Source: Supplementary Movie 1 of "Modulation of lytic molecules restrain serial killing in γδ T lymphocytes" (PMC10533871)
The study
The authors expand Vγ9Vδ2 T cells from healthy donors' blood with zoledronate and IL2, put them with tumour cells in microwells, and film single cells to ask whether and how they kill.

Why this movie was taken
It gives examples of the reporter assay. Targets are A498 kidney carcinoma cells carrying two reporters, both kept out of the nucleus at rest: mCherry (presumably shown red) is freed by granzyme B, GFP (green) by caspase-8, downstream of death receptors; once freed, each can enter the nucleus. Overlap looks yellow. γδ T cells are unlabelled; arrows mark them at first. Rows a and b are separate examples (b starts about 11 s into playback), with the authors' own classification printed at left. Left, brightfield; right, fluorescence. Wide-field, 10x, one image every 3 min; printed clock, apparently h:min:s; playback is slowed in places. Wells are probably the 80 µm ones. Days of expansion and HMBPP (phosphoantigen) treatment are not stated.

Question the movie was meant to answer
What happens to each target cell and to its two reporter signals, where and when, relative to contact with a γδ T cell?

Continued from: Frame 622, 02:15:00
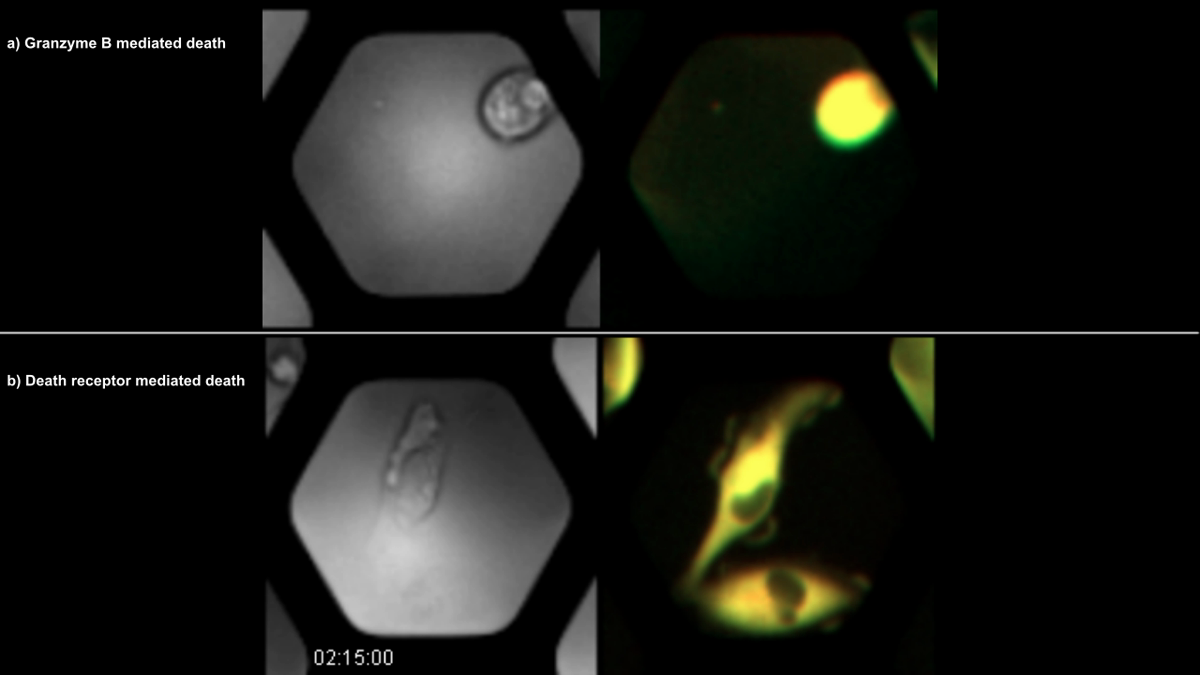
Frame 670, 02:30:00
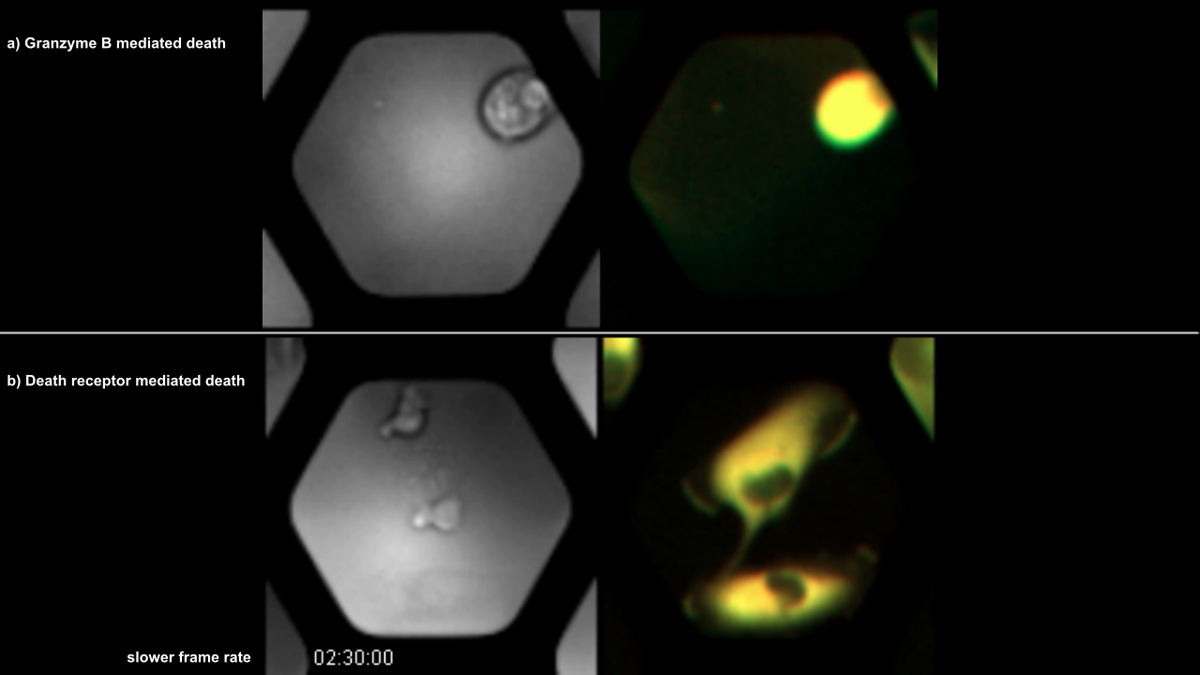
In row b, the first target respreads rather than collapsing, while γδ T cells keep making contact with it. Its spindle broadens into a paddle between 135 and 150 min, a looped lamellar margin grows at the upper end, and the lower arm thins to a thread. This polarised shape, with a spreading front and a retracting tail, probably reflects actin-driven protrusion balanced by rear contraction. As the body flattens, its brightest region dims, supporting thickness as the cause. The earlier contraction was thus not the start of death.

At least two T cells are present. At 144 min one lies near the target's upper flank while a blurred one is by the wall beyond the second target's far end, so my earlier single-cell tracks and speeds are unreliable. At 150 min one is still at the upper flank and another lobed one overlaps the target's lower edge, by the nucleus. The second contact is new and its engagement unclear.

Both targets' nuclei still exclude both reporters: the first target's nuclear GFP stays at about 0.3 of its cytoplasmic level, as before, so neither granzyme B nor caspase-8 activity is detectable yet.

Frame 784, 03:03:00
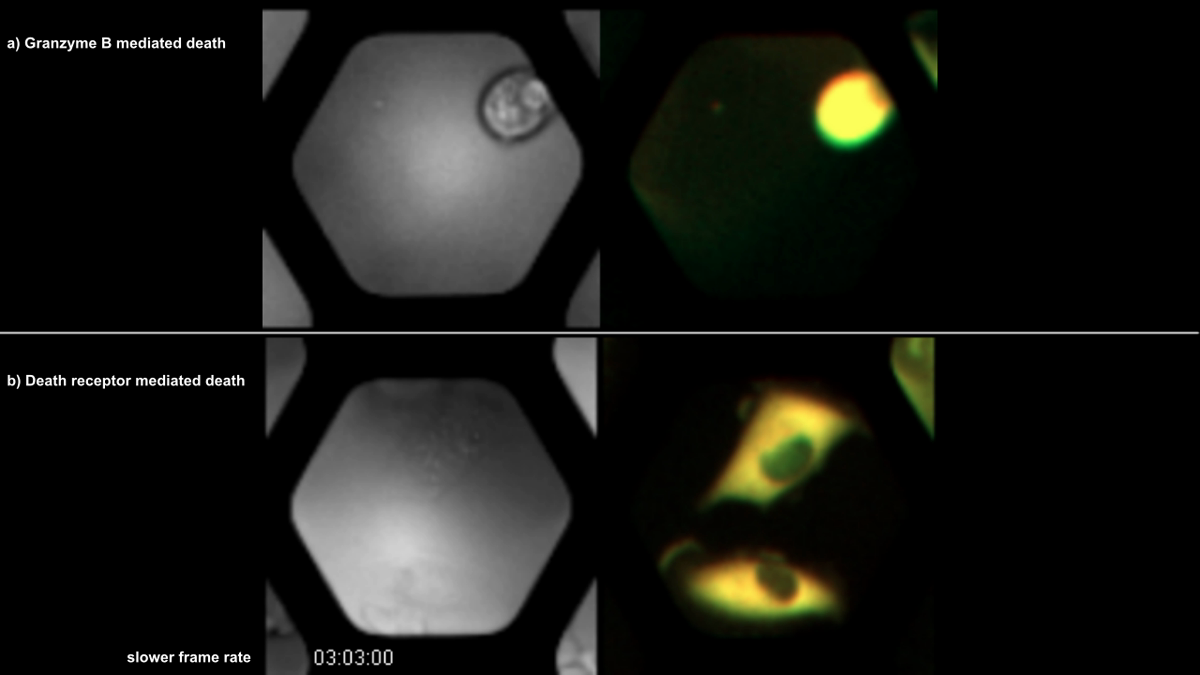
In row b, the first target is probably beginning to show caspase-8 activity while still well spread. Its nuclear GFP stays near 0.3 of the cytoplasmic level until 02:39, reaches 0.34–0.38 between 02:45 and 02:54, and is about 0.4 by 03:00–03:03, whereas mCherry stays near 0.25 and the second target's nucleus does not change. This fits slow cleavage after death-receptor engagement, without detectable granzyme B delivery. The gradual rise leaves its exact onset uncertain; thinning could contribute early on.

The rise follows a run of contacts. Two γδ T cells lie at this target's upper end at 02:33–02:39. At 02:42 one is still there, and another lies beneath the opposite, trailing flank as a round, unlabelled body that pushes the reporter aside into a ragged rim. That cell has moved off by 02:45, and the upper one slides along the flank by 02:48 before leaving. At 03:00–03:03 a lobed T cell is at the second target's end and wall side, and none is clearly on the first, so the signal does not require continuing attachment. Which contact started it is unknown.

The target withdraws its tail into a concave, tensioned edge. It has not collapsed.

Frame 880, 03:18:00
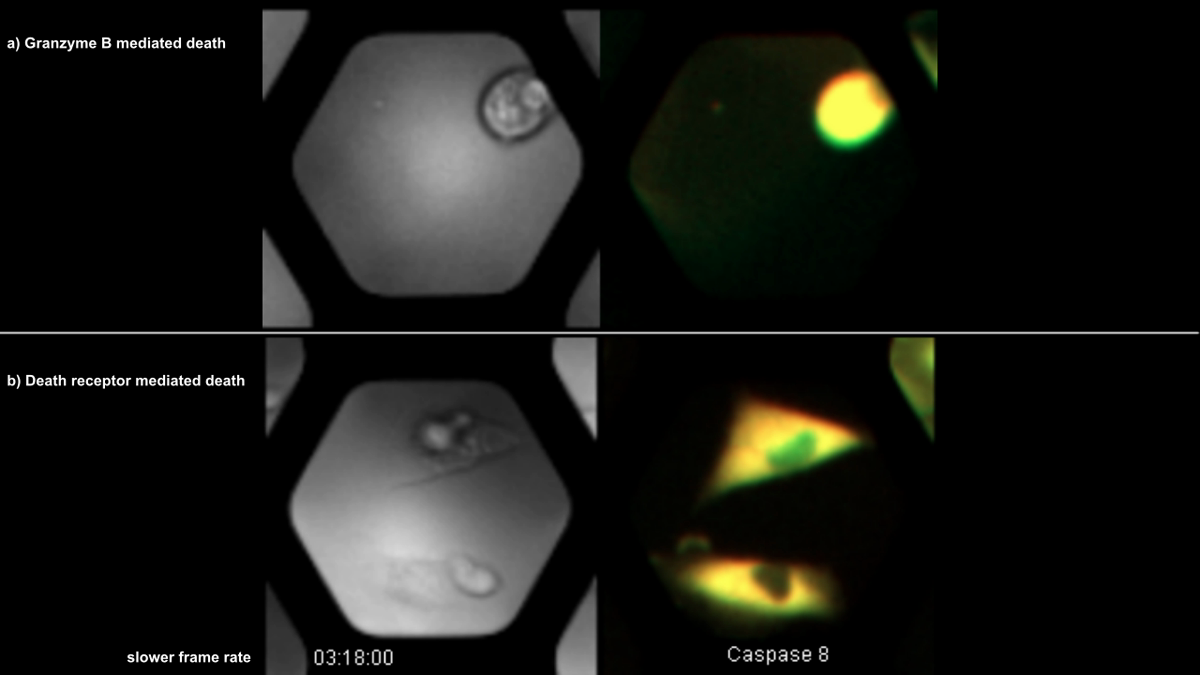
In row b, the first target's caspase-8 activity is now clear: nuclear GFP climbs from about 0.4 of the cytoplasmic level at 03:06–03:09 to 0.6 at 03:15, while mCherry stays near 0.25. This strengthens the 03:03 reading; thinning or channel offset would not explain such selective enrichment. The authors mark caspase-8 from 03:06. A blurred cell, probably a T cell, passes along the wall near the target's upper corner at 03:06, but none is clearly on this target until at least 03:15, so once death receptors are engaged, signalling probably sustains itself without continuing contact.

The target still remodels, broadening its lower tail into a small lobe by 03:09. By 03:18 that lobe has drawn in and the cell is a brighter, tauter triangle with sharp relief in brightfield. This may be early apoptotic contraction, though it recovered from a similar one earlier. A refractile, knobbed body now lies over it, probably a T cell arriving after the GFP signal was established.

Meanwhile a crawling T cell rounds the second target's wall side at 03:06, reaches its end at 03:09, moves off, then returns, rounded, at 03:15 and is elongated again by 03:18. That target's nucleus stays dark, so contact has not yet produced detectable cleavage.

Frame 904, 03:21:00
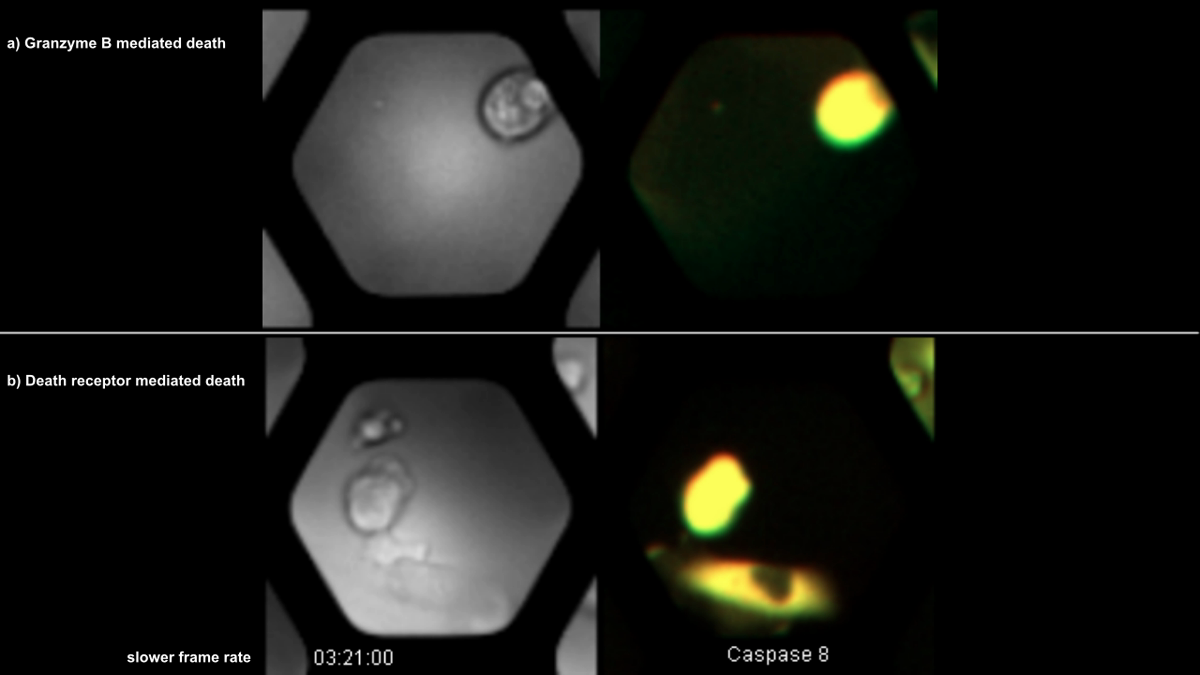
In row b, the first target goes from an attached, tensed cell to a collapsed one within a single 3-min interval. Its outer corners let go and the body recoils toward its lower tail, leaving a compact, lobed mass with a faint residual tether. This probably marks executioner caspases downstream of caspase-8 driving cortical contraction and adhesion loss, so the taut triangle at 03:18 now looks like early apoptotic contraction. Nuclear GFP was raised by about 03:00, so caspase-8 activity preceded collapse by roughly 20 min or more, against about 6 min from the first nuclear mCherry in row a.

The target remains intensely fluorescent, so gross rupture is not evident, but its nucleus is now unreadable. A small, non-fluorescent cell above it suggests the refractile body at 03:18 was a γδ T cell. A late granzyme B hit cannot be excluded, though caspase-8 signalling came first.

Another lobed cell, probably a second T cell, lies along the second target's edge, and a faint rounded outline in the wall corner beyond that target's end is perhaps a third. The second target's nucleus still excludes both reporters.

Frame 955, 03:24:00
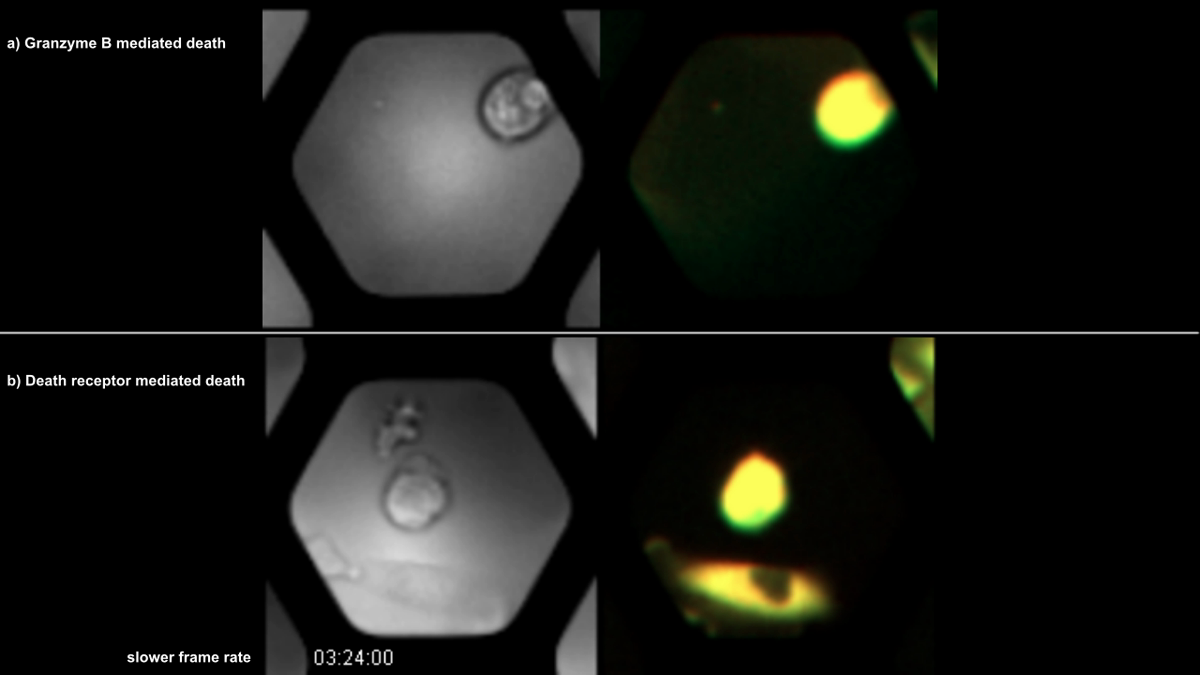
In row b, the first target completes its detachment and rounds up, as the γδ T cell's neighbour rather than its anchored prey. The lobed mass becomes a compact, slightly pointed ball, its tether is gone, and it shifts about 10 µm toward the middle of the well. Losing the last adhesions while the cortex contracts probably explains both changes. The small non-fluorescent cell above it, probably a T cell, stretches into a lobed chain reaching the ball's pointed top, so it may also be tugging on it.

The target keeps its bright reporters, so apoptosis without gross rupture still fits. The GFP-rich patch at its lower margin is not clearly nuclear, and channel offset may contribute.

The second target's nucleus stays dark. The lobed cell on its edge is no longer there; a similar shape now lies at its far end, either that T cell after crawling or the target's own thin margin. Neither protease has responded detectably there.

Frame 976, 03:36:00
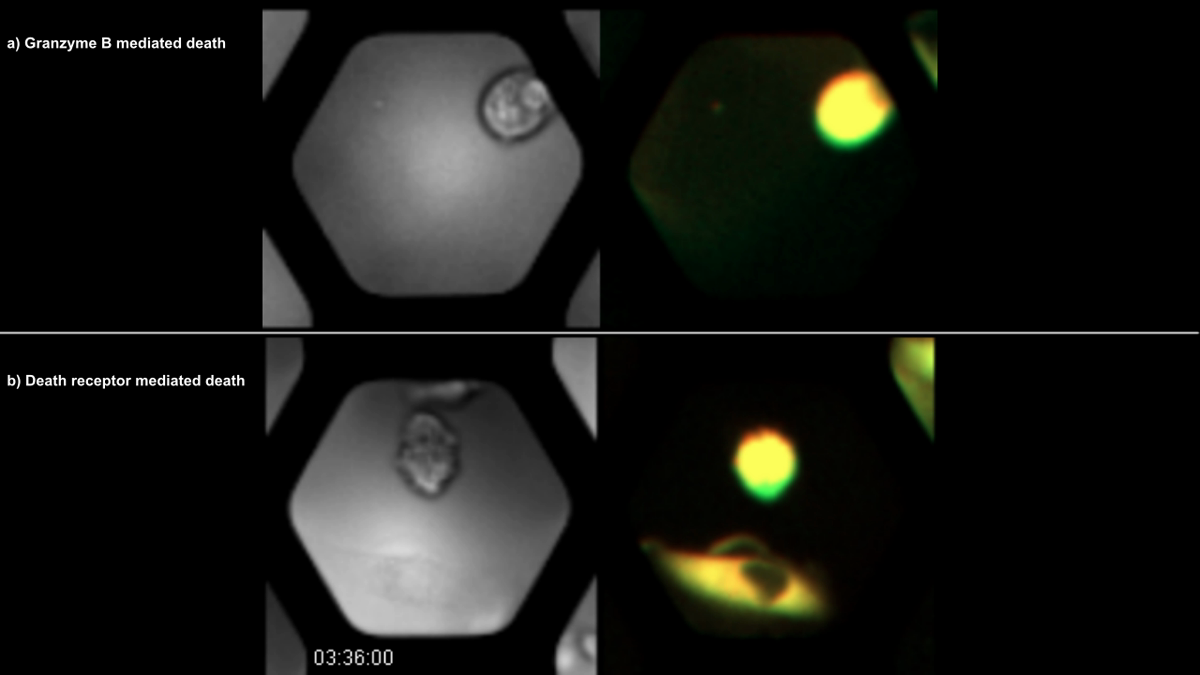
In row b, the first target now goes through a surface-blebbing phase while a γδ T cell crawls around its detached body. Small knobs appear by 03:27, roughen the whole ball by 03:30–03:33 and are still present in brightfield at 03:36, although the fluorescent outline looks somewhat smoother by then. Actomyosin contraction late in caspase-driven death probably produces them, as in row a, but here detachment came first. The T cell moves from one flank at 03:27 to the underside, then the opposite flank by 03:33, so it seems mobile rather than locked in a synapse. The ball drifts roughly 10 µm toward the far wall, perhaps pushed or towed. It stays bright, without gross rupture; its GFP-rich lower cap resembles row a's fringe, so it is not reliable evidence of caspase-8.

The lobed cell at the second target's far end was indeed a T cell: it crawls around the wall to near the dying ball by 03:33. The second target keeps a dark nucleus and extends a looped margin from 03:30, probably a ruffle, so that contact has triggered no detectable cleavage.

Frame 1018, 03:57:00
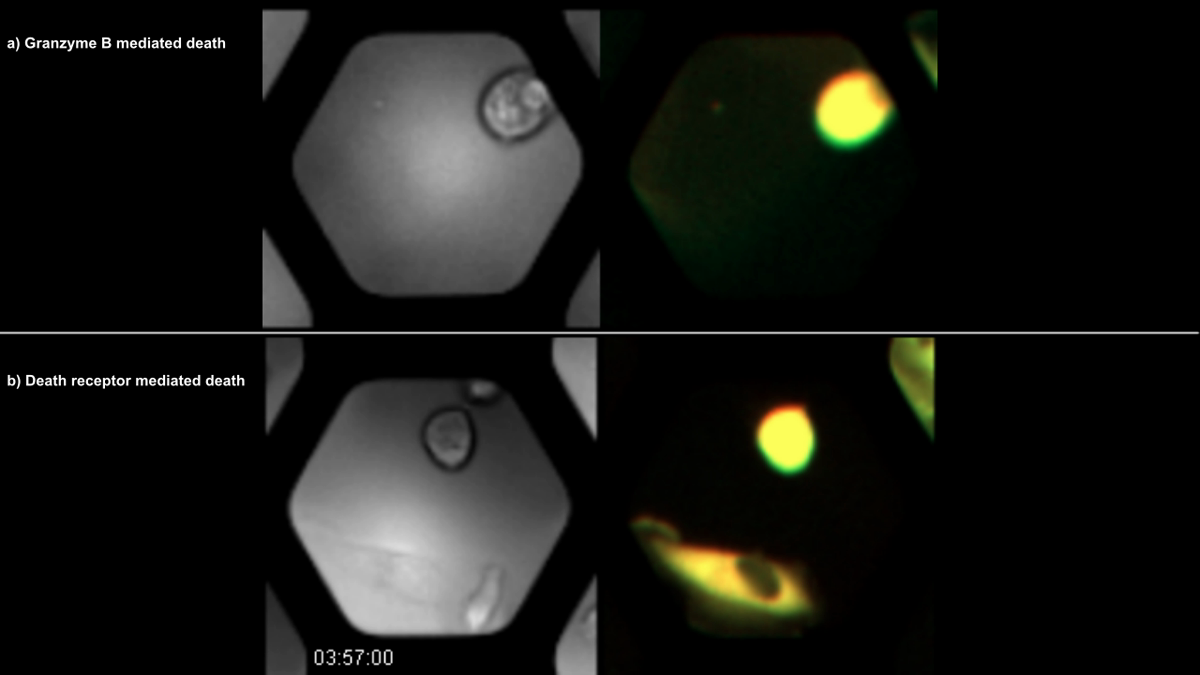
In row b, the first target passes from active blebbing to a quieter, condensed corpse, as row a's target did. It is still knobbly at 03:39–03:51, then gives way to a smooth, egg-shaped ball by 03:57, probably because cortical contraction is running down. It stays bright and has not respread, so death without gross rupture still fits. The thick GFP-rich cap thins as the blebs go, suggesting that it was partly a thinner surface bulge rather than nuclear signal.

Two T cells crawl here, and the faint rounded outline persists in the wall corner beyond the second target's end. One non-fluorescent lobed cell moves around the ball from 03:45, reaching its upper side by 03:54 and the far wall by 03:57. The corpse shifts about 6 µm in that direction during the last 3 min, with its top pointed toward the cell, so it was probably towed. The other crawls down the side wall at roughly 4 µm/min and reaches the second target's end.

That target's arched ruffle collapses by 03:45 and a new one forms at its opposite tip; its nucleus remains dark, so neither protease has detectably responded there.

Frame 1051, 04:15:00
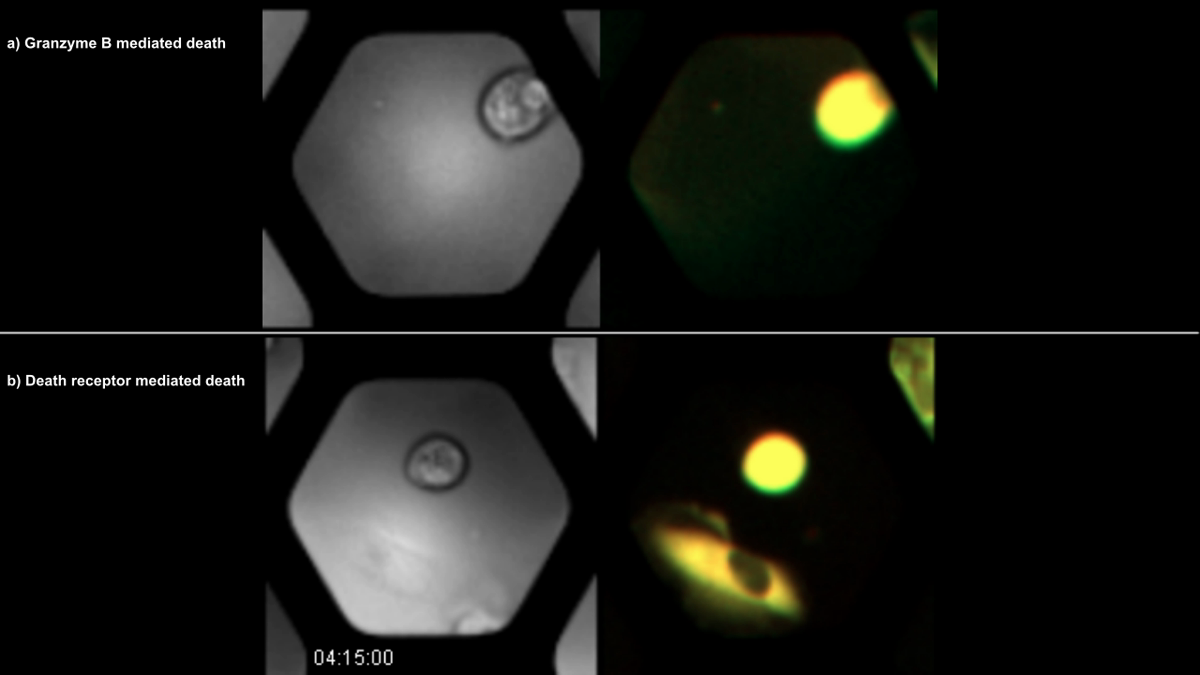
In row b, the first target's corpse relaxes into a smooth sphere once the γδ T cell lets go, while the second target survives continued company. The pointed top is blunted by 04:00, when that T cell has moved to the side wall, and the ball is round by about 04:12. This supports the idea that it was pulling on the corpse. The corpse then drifts back roughly 8 µm toward the second target, probably passively because it has no adhesions. Its surface stays quiet and its reporters bright, and its projected area holds steady, so secondary necrosis is not evident almost an hour after collapse.

The second T cell goes from elongated to compact by 04:00 at the second target's end. At 04:03 it lies at the wall beside a faint ring-shaped outline in the corner while the other T cell is still on the side wall, so three T cells are probably present. Contact with the target is likely but not resolved. Its nucleus stays dark, so 18 min of proximity has brought neither detectable granzyme B nor caspase-8 activity; caspase-8 could still lag. Its opposite tip ruffle grows back along the free edge until 04:12, then breaks up by 04:15, as normal lamellar turnover would.

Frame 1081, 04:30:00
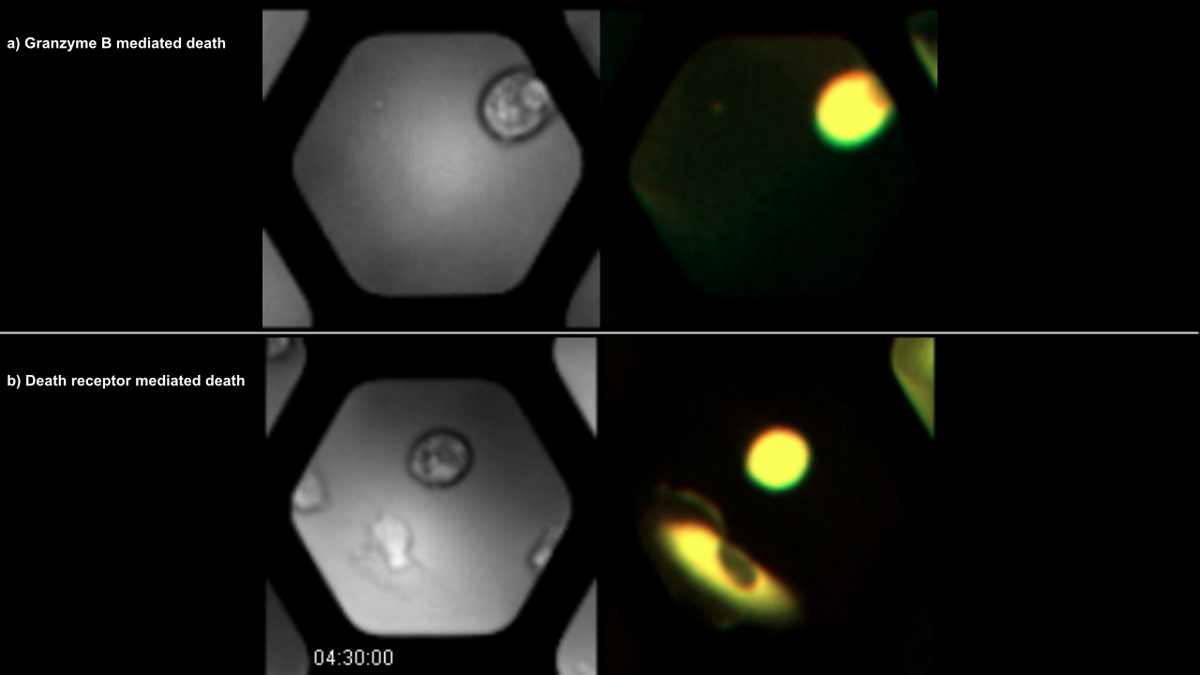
In row b, γδ T cells now repeatedly crawl over or against the second target, with no clear protease response yet. One elongates beside its end by 04:21, and a lobed cell overlaps its body at 04:24, with two more behind it at the target's end. At 04:27 all three are sharp and separate, which confirms the count suggested at 04:03. The third was probably the faint outline in the corner. A recent division is less likely: in another well of this study a dividing γδ T cell stays round for over 20 min before splitting, and none here does so. By 04:30 one lies over the target beside its nucleus, another is near its tip, and the third is on the opposite wall. Such fast exchange suggests scanning more than a stable synapse.

The target's wall-side lamella withdraws, leaving a narrower, brighter spindle, while a looped ruffle grows along its free edge. This probably reflects contraction with continuing actin protrusion. The nucleus remains darker than the cytoplasm in both reporters alike, so the contraction is not yet evidence of death; in the first target similar contractions led once to recovery, once to collapse.

The corpse remains smooth and bright.

